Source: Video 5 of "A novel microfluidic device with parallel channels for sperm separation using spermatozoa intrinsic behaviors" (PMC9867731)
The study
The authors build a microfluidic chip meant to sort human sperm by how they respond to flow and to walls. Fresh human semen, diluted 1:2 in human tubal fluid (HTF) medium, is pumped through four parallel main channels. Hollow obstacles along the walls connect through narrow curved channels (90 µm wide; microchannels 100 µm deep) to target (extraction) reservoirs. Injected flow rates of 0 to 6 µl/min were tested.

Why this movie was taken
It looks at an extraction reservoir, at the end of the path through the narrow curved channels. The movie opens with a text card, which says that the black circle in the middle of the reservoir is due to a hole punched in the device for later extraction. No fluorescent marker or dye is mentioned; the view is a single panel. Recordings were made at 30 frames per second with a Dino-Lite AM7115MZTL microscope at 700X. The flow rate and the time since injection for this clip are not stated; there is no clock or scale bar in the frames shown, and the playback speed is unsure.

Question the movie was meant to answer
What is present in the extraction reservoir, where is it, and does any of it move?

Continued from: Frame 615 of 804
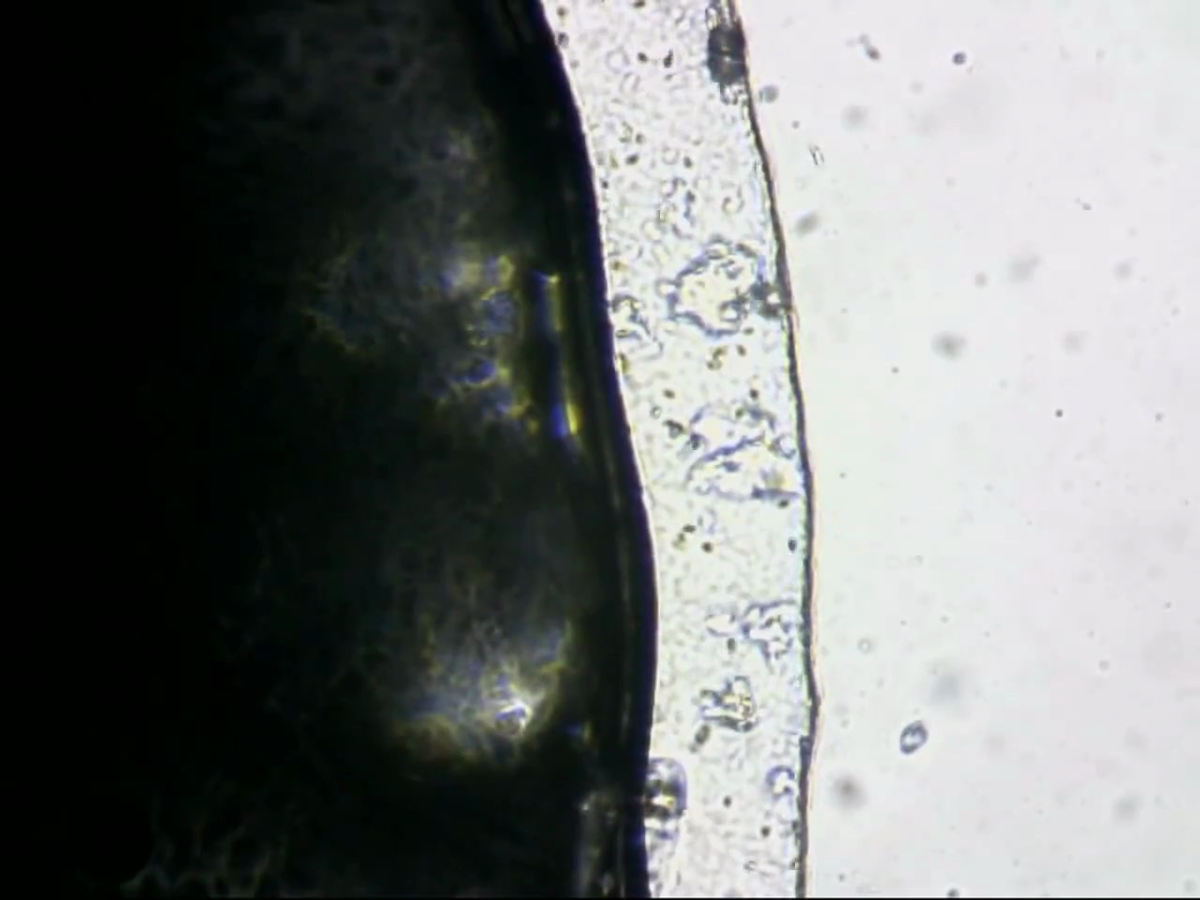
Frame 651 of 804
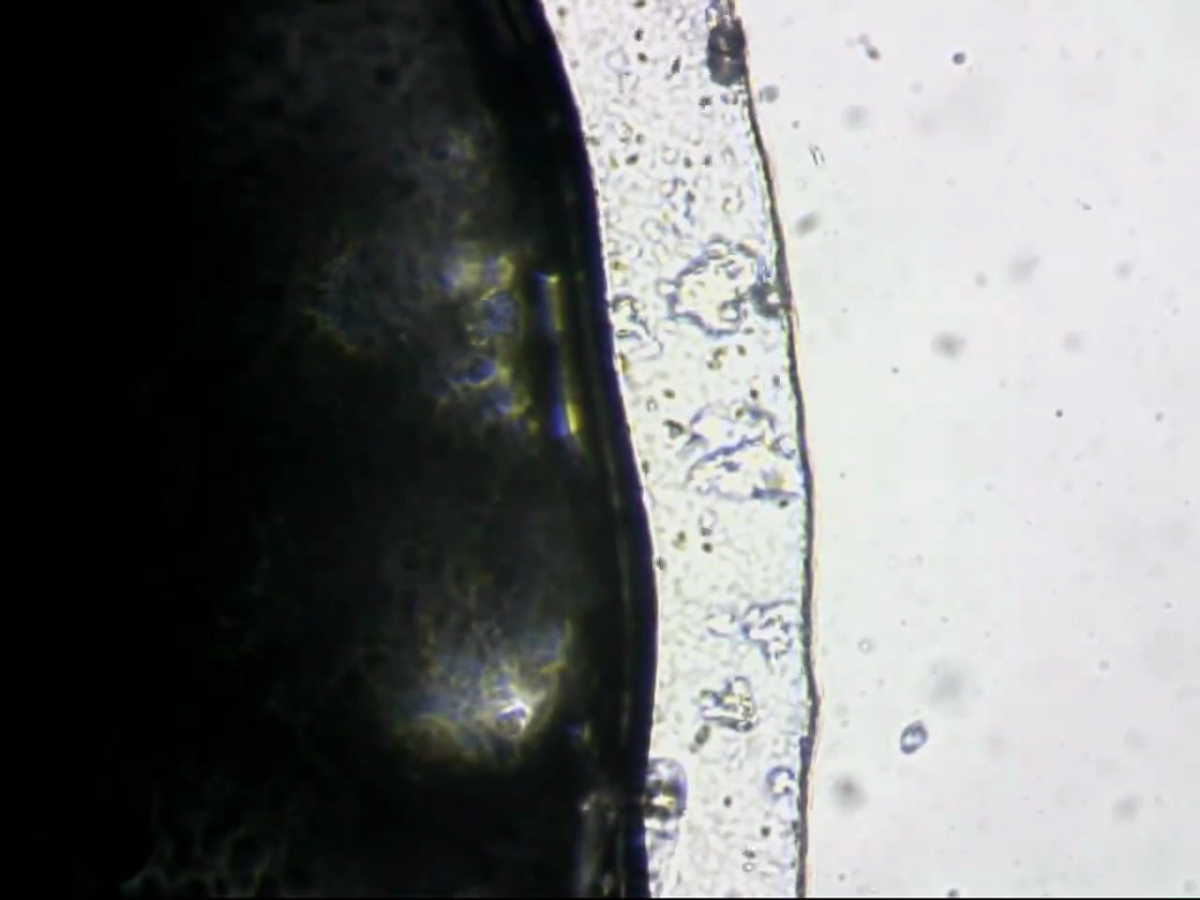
Two sperm travel in file along the outer wall toward the crowded end. The dark body against the wall at the start swims on beside it for roughly 70–80 µm in 1.2 s, about 60 µm/s at normal playback. Another comes into view ahead of it near the wall and has reached the wall-attached clump by the close. The follower is by then beginning to stand off from the wall as it nears the same clump, where earlier cells also left it.

The body that lay beside the small irregular patch crosses to the hole's edge and turns along it toward the crowded end, so the hole's rim may be followed as well, at least briefly. Meanwhile a swimmer heading the other way comes down toward the long-immobile pair and lies next to it at the close as a pale, ring-like body. A swimming head can change from dark to pale as it rolls or changes depth, so the contrast need not mark a different cell type.

The patches and many small bodies stay fixed. With cells going opposite ways in the same second, a shared current is not a workable explanation.

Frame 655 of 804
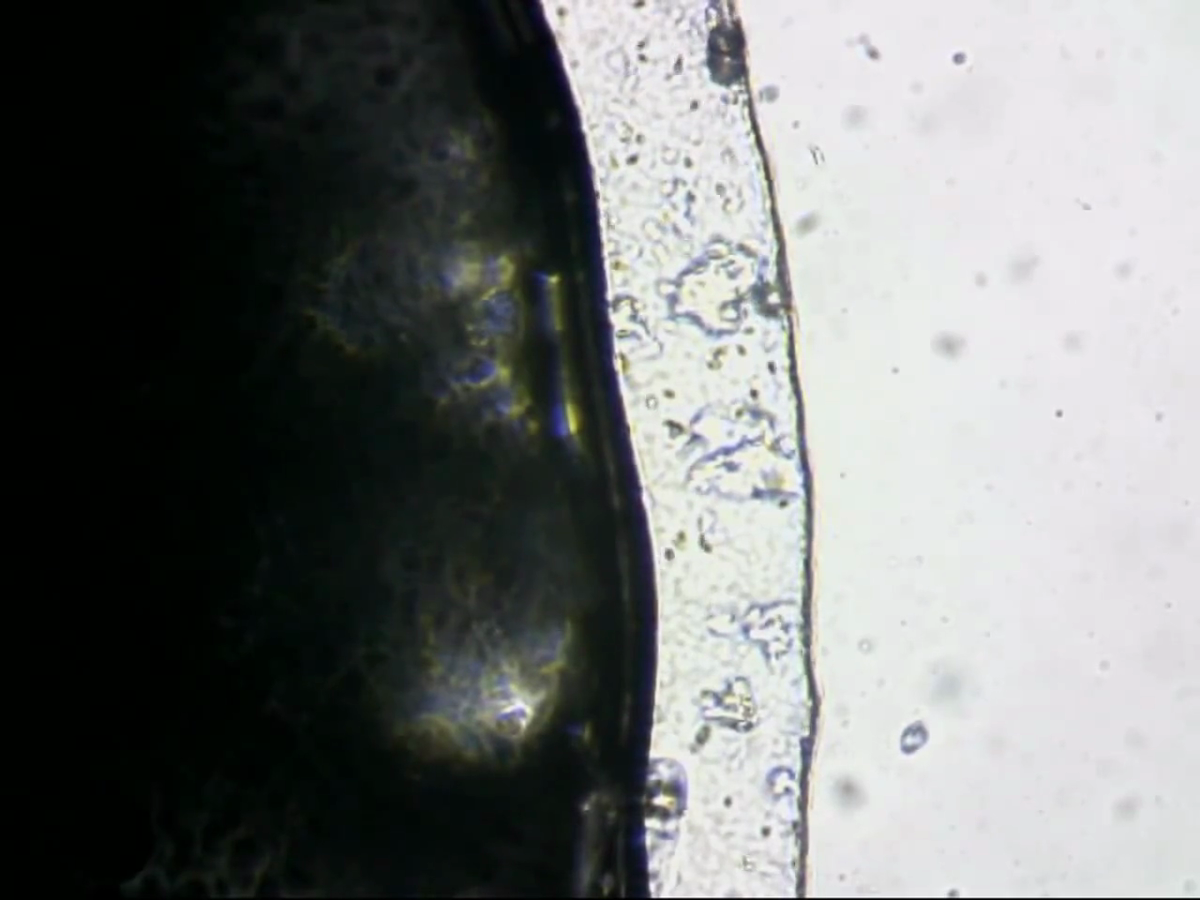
Individual sperm can be followed even over these four frames, about 0.13 s at normal playback, and they swim in opposing directions. In the crowded region a small dark head moves past stationary neighbours, away from the crowded end and slightly toward the outer wall, by two to three of its own lengths. Beside the wall on the other side of the clump, the cell that had been following the wall moves about one body length toward the crowded end, so the two are approaching each other.

Farther along, a dark body on the hole's side of the strip shifts about one body length toward the long-immobile pair, also away from the crowded end. Opposed steps a short distance apart, among fixed patches and still bodies, are what independent flagellar propulsion predicts and a shared current does not. The first cell's pace, about ten or more head lengths in half a second, is that of a fast progressive sperm and far exceeds Brownian motion, although no tail is resolved.

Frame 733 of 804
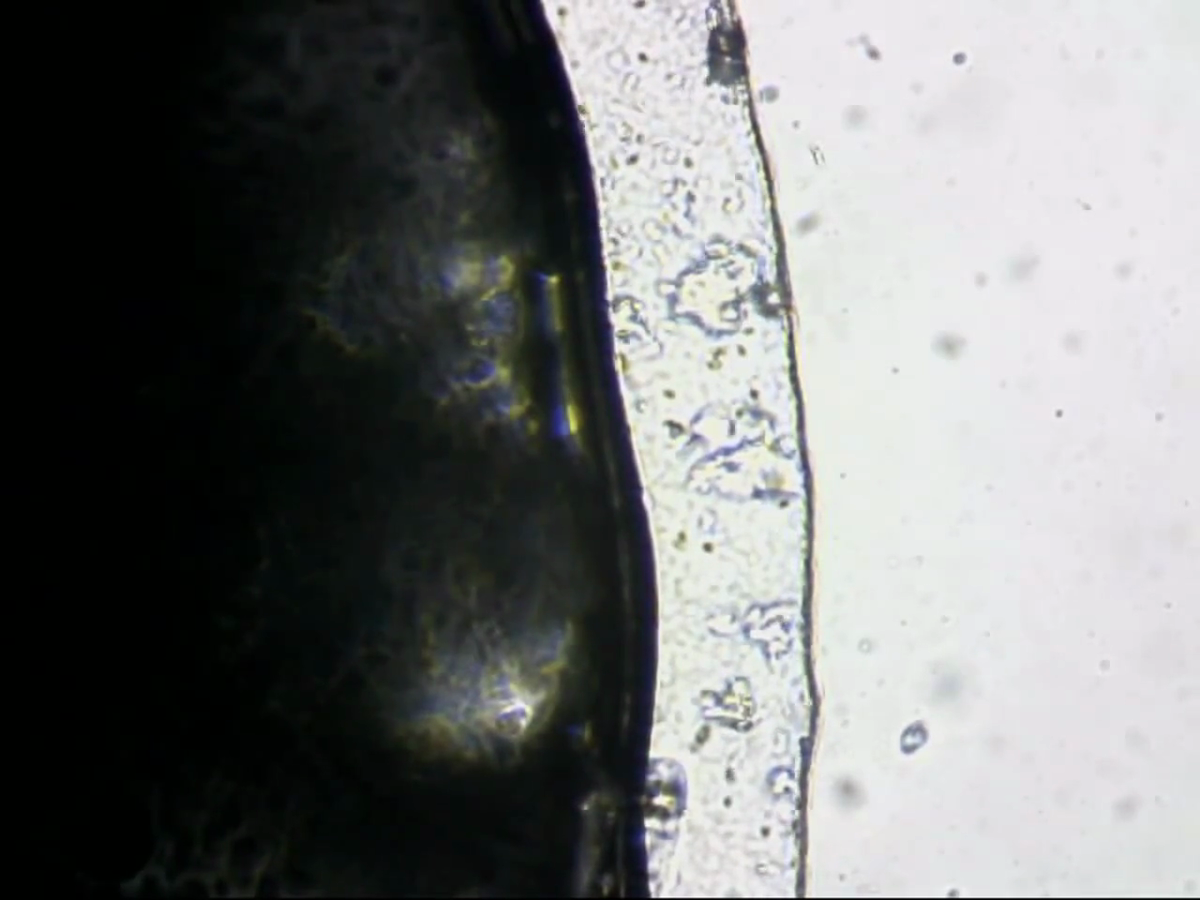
Sperm use the outer wall in both directions during this interval. One swims nearly the whole visible wall toward the crowded end, passing the adhered patches and the clump. The cell that led the earlier file also continues along the wall to that end. Later another leaves open medium beside the patches, meets the wall and runs along it away from the crowded end, so arrival at a wall is followed by travel along it.

The follower from that file leaves the wall at the clump. A dark head then emerges on the clump's other side and crosses the crowded region obliquely to the hole's edge; these are probably one cell, though a swap within the clump is possible.

The dark body that had approached the long-immobile pair swims past it and on, behind the small irregular patch. By the close it is the dark body beside a stationary one farther along, having kept to the middle of the strip. Its passage shows that settled bodies need not capture swimmers. The patches and most small bodies hold position. If the still bodies are sperm, they may have swum in and later stuck or lost motility, or been carried in during filling; the movie cannot separate these.

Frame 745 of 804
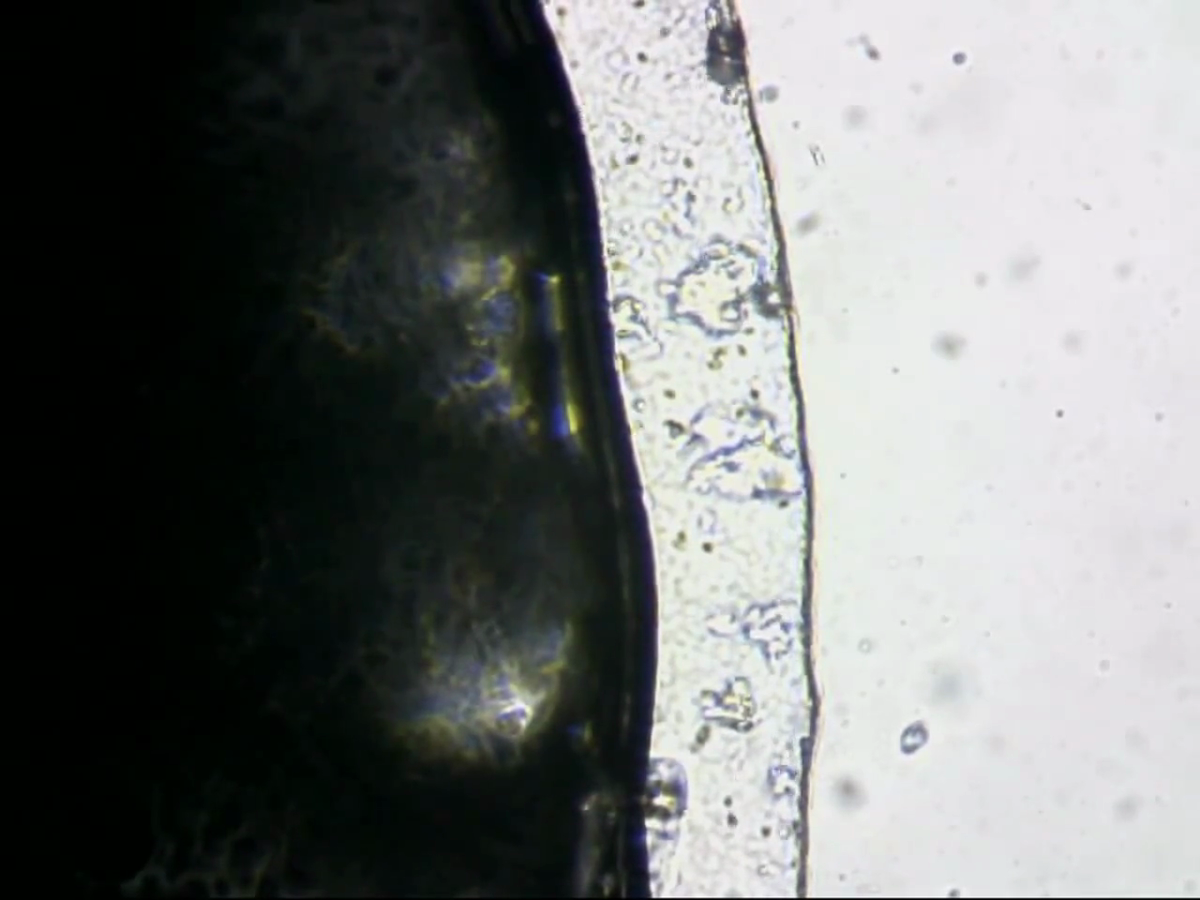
A swimming sperm slips past a settled neighbour without being held by it. The dark body that lay beside a stationary one, far from the crowded end, closes to within about a body length, glides by and by the end lies on the far side. It covers some 15–20 µm in 0.4 s at normal playback, or about 40–50 µm/s, ordinary progressive swimming for human sperm, along a path that can be followed frame by frame. Low capture fits settled cells or debris that are not very sticky, although one pass is little evidence.

This cell runs along the middle of the strip, whereas others keep to the outer wall. One ends its long wall run at the crowded end, and another swims along the wall in the opposite direction. The reservoir therefore holds both wall-following and mid-strip swimmers.

The pale, ring-like body near the hole's edge stays where it already lay as the interval began, and a dark swimmer passes close to it. The long-immobile pair and the patches stay put, so one shared current remains unlikely.

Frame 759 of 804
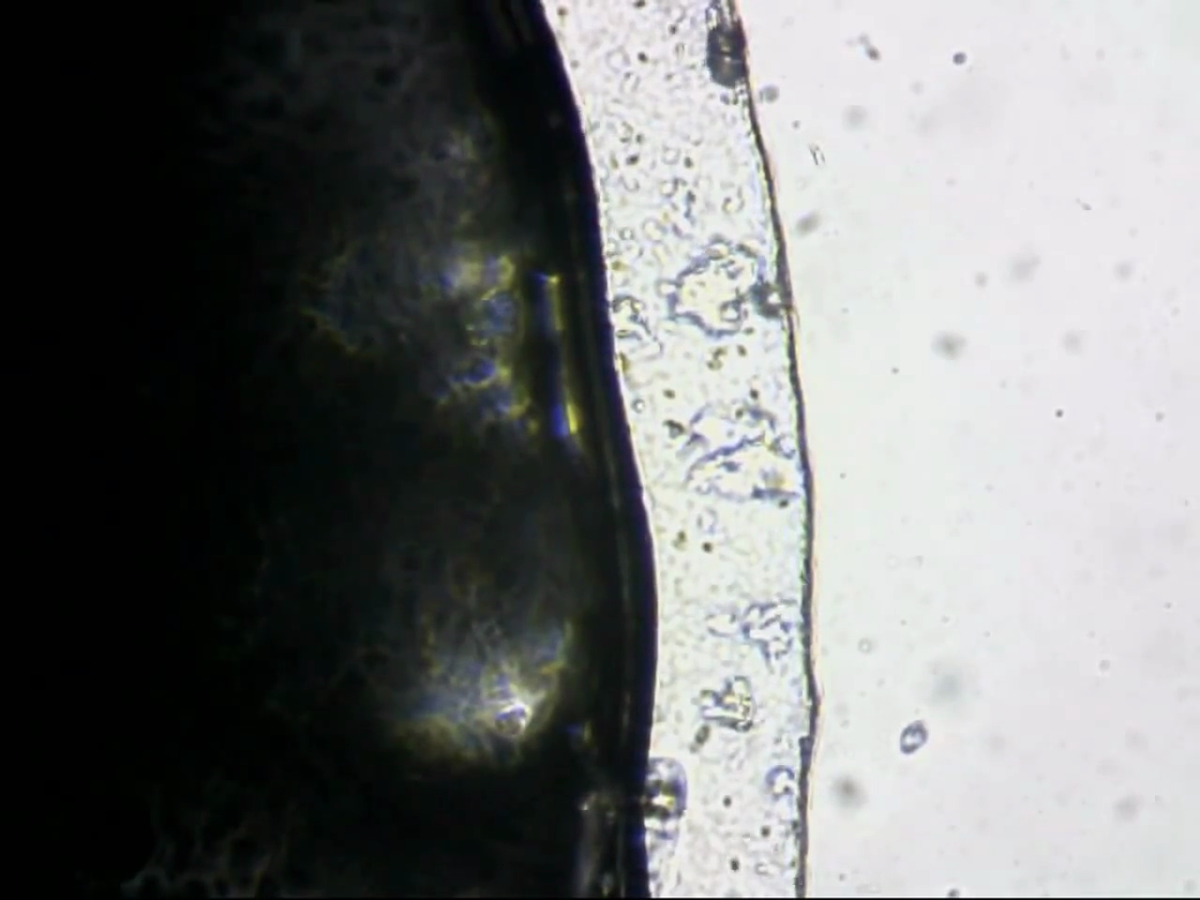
The sperm that slipped past its settled neighbour keeps going. The settled body is still in place, and the swimmer moves another three head lengths or so away from the crowded end, roughly 15–20 µm in about 0.5 s at normal playback, or 30–40 µm/s. Its course and pace barely change, so the encounter neither stopped nor clearly turned it, as expected of steady flagellar propulsion.

Away from this mid-strip swimmer, another dark head runs along the outer wall in the same general direction, away from the crowded end, having come along the wall beside the larger irregular patches. A third, faint one moves along the hole's edge the same way, faster than either. Sharing a direction could suggest a current, but their speeds differ severalfold while the pale body at the hole's edge, the long-immobile pair and the settled neighbour do not move. Independent swimming remains the better reading.

The pale body has now stayed in place beside the hole's edge, so it may be resting or stuck.

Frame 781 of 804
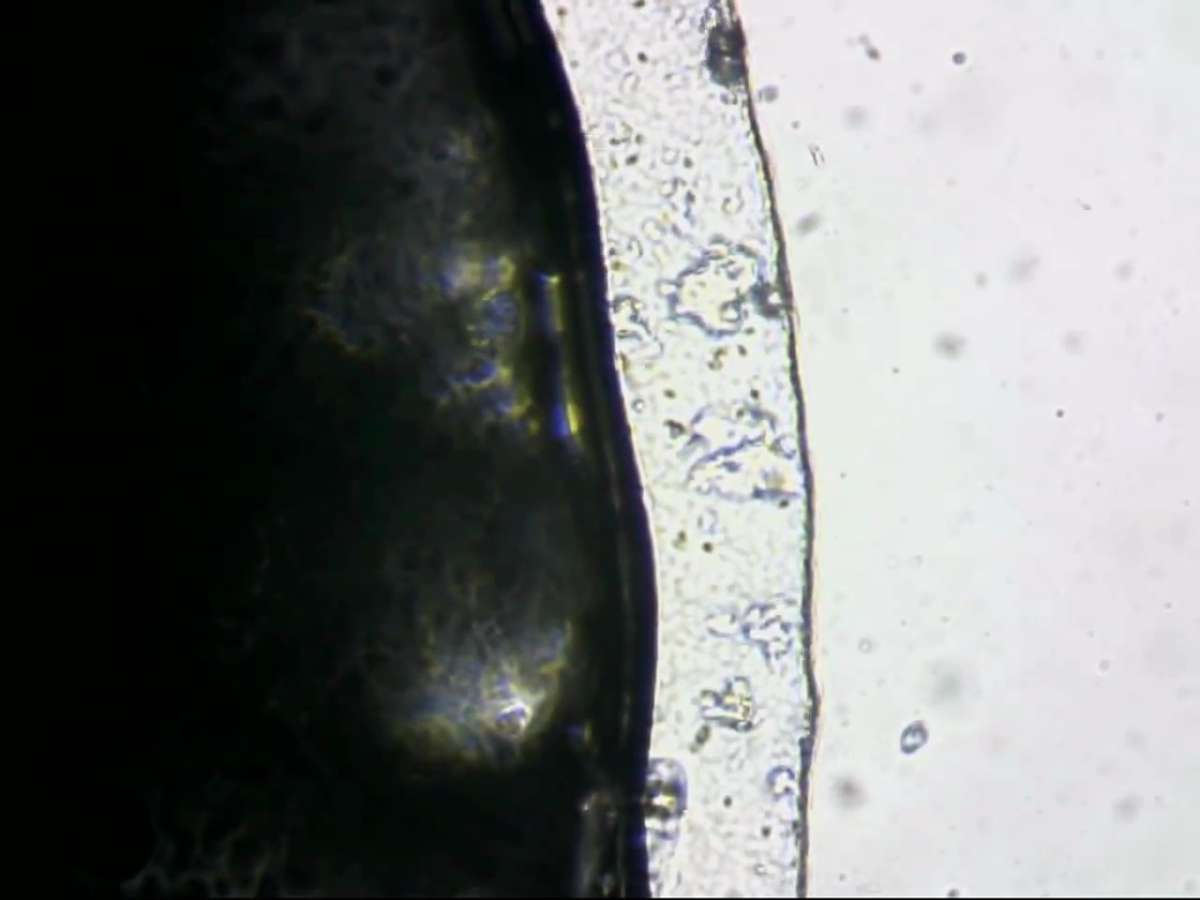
The sperm that had passed its settled neighbour swims out of view. Early in the interval it is still heading away from the crowded end at its steady pace, then it passes the end of the visible strip. It had been followed for about 4 s, from near the hole's edge past the long-immobile pair and the settled neighbour, without sticking to either.

A second swimmer continues along the outer wall in the same direction, past the adhered patch, for several tens of micrometres. It fades from view near a bulge where the wall bends outward; it may have left the wall there, changed depth or stalled against the irregularity. The cell moving along the hole's edge is also lost early on.

At the crowded end a few loose bodies have shifted while most neighbours hold still, and the long-immobile pair, the small cluster between the patches and the patches themselves remain in place over about 0.7 s at normal playback. A motile minority thus keeps passing through settled or stuck material.

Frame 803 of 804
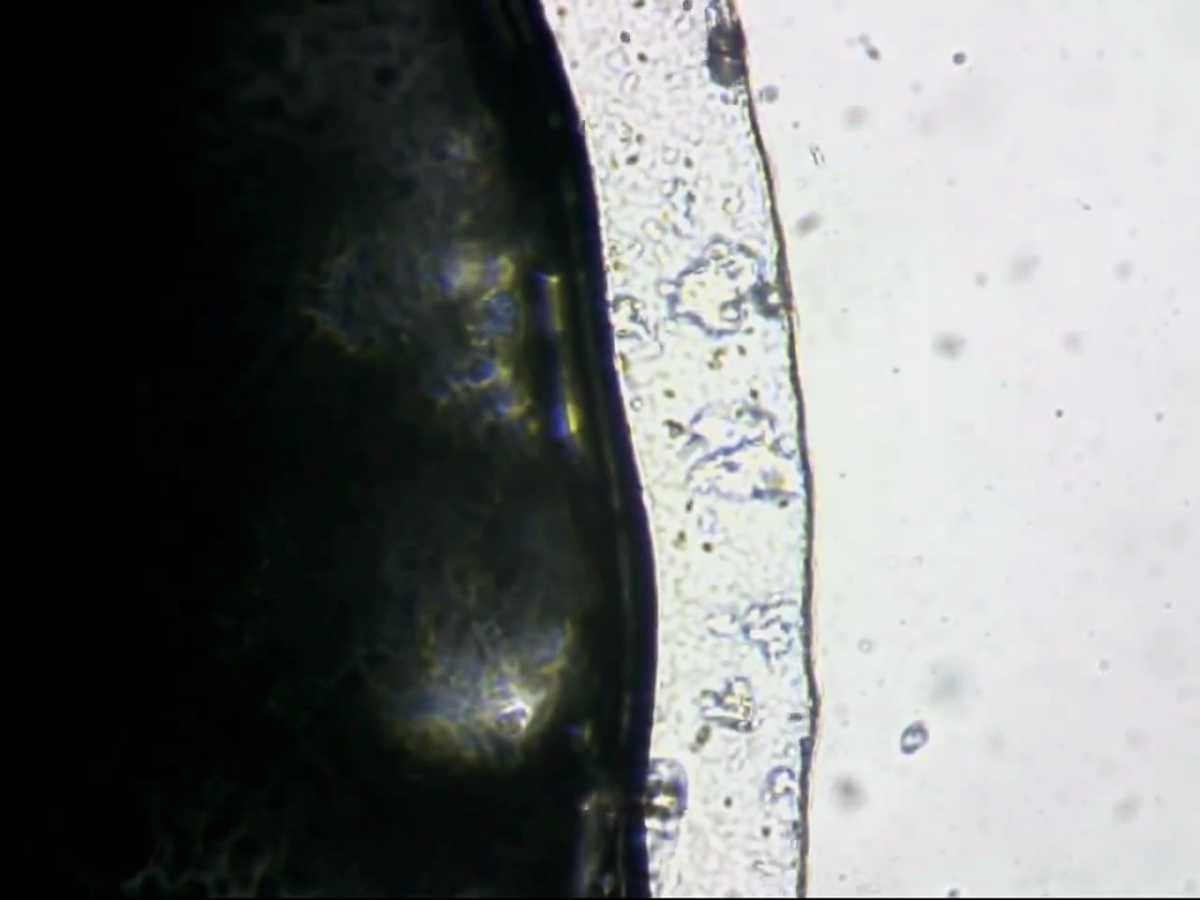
The reservoir ends as it has looked throughout, with a motile minority swimming among many bodies that are settled or stuck. A dark head swims from the crowded side, past the edge of the larger irregular patches, toward the long-immobile pair, and lies a short way from it at the close. It covers about nine head lengths in two-thirds of a second, so it arrived by swimming rather than merely rising into focus.

At the outer wall, a dark body jitters near the bulge where the wall bends outward without making headway. It may be a sperm beating against the irregularity; in other work, boundary shape can scatter or hold swimmers, but no tail is resolved here.

The pair, the patches and the pale body at the hole's edge hold still, so that pale body is probably resting or stuck. Taken together, the movie shows motile cells moving in both directions along the outer wall and also through mid-strip, with no clear slowdown. That supports the authors' statement that motion is evident near the walls. How each cell reached the reservoir, and what happens in the hidden centre, are not shown.

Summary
Human sperm swim when dynein motors, fuelled by ATP, bend the flagellum. In other work they follow walls (PMC7299960), and this chip uses that tendency to guide motile cells into a side reservoir. The first frames hold only the authors' text. From frame 105 (about 3.5 s at 30 frames per second, if playback is normal), the lit strip between the punched hole and the outer wall holds many small bodies, most of them still and densest at one end, plus a motile minority.

Swimmers repeatedly run along the outer wall. One can be followed for about 300 µm (frames 237–378, 7.9–12.6 s) at roughly 65 µm/s, past a clump attached to the wall; others follow in frames 422–545, 522–661 and 640–740. Most head toward the crowded end, but some go the other way (frames 105–180 and 699–775). Scale is taken from the 90 µm channel in a companion clip, assuming equal magnification. Opposed directions among still neighbours show self-propulsion rather than a shared current, with no clear slowdown or growth in the fixed population.

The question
The reservoir holds many head-sized bodies, probably sperm, plus irregular patches that may be residue or chip marks (frames 105–803). The still bodies lie across the strip's whole width. The moving ones are concentrated at the outer wall: about two-fifths of the fast-swimmer positions that could be followed fell in the outermost tenth of the strip. Others cross open medium, such as the cell that passes the immobile pair and a settled neighbour before leaving view (frames 645–769).

So yes, some cells move, and the authors' statement that motion is evident near the walls is supported. The hole hides the centre, so enrichment relative to the whole reservoir is unknown. Tails are unresolved, depth is not seen, and the arrival route is not shown. A few pale, ring-like bodies creep at only a few micrometres per second in different directions, so weak local currents or feeble beating are not excluded for them.

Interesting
First, many bodies stay immobile in a reservoir meant for motile cells. They may be sperm that swam in and then stuck or died, cells carried in passively, or debris. Their stillness is clear; their identity is uncertain. Viability and DNA staining, plus a control with immobilised sperm, would separate these.

Second, still bodies crowd toward one end, and most wall runs also head that way. Wall-following could deliver cells there to be trapped, or the crowd could reflect settling near an inlet. Both patterns are clear, the link is a guess. Imaging the whole reservoir from first filling, with tracer beads, would test it.

Third, small obstacles at the wall redirect swimmers. One cell follows the wall past the attached clump (frames 331–345), while others leave the wall there (frames 545–563 and 657–663). The clump probably breaks the contact between beating tail and wall that steers the cell. The departures are seen, the mechanism is inferred. Chips with bumps of known size, and high-speed three-dimensional tracking with resolved tails, would test it.

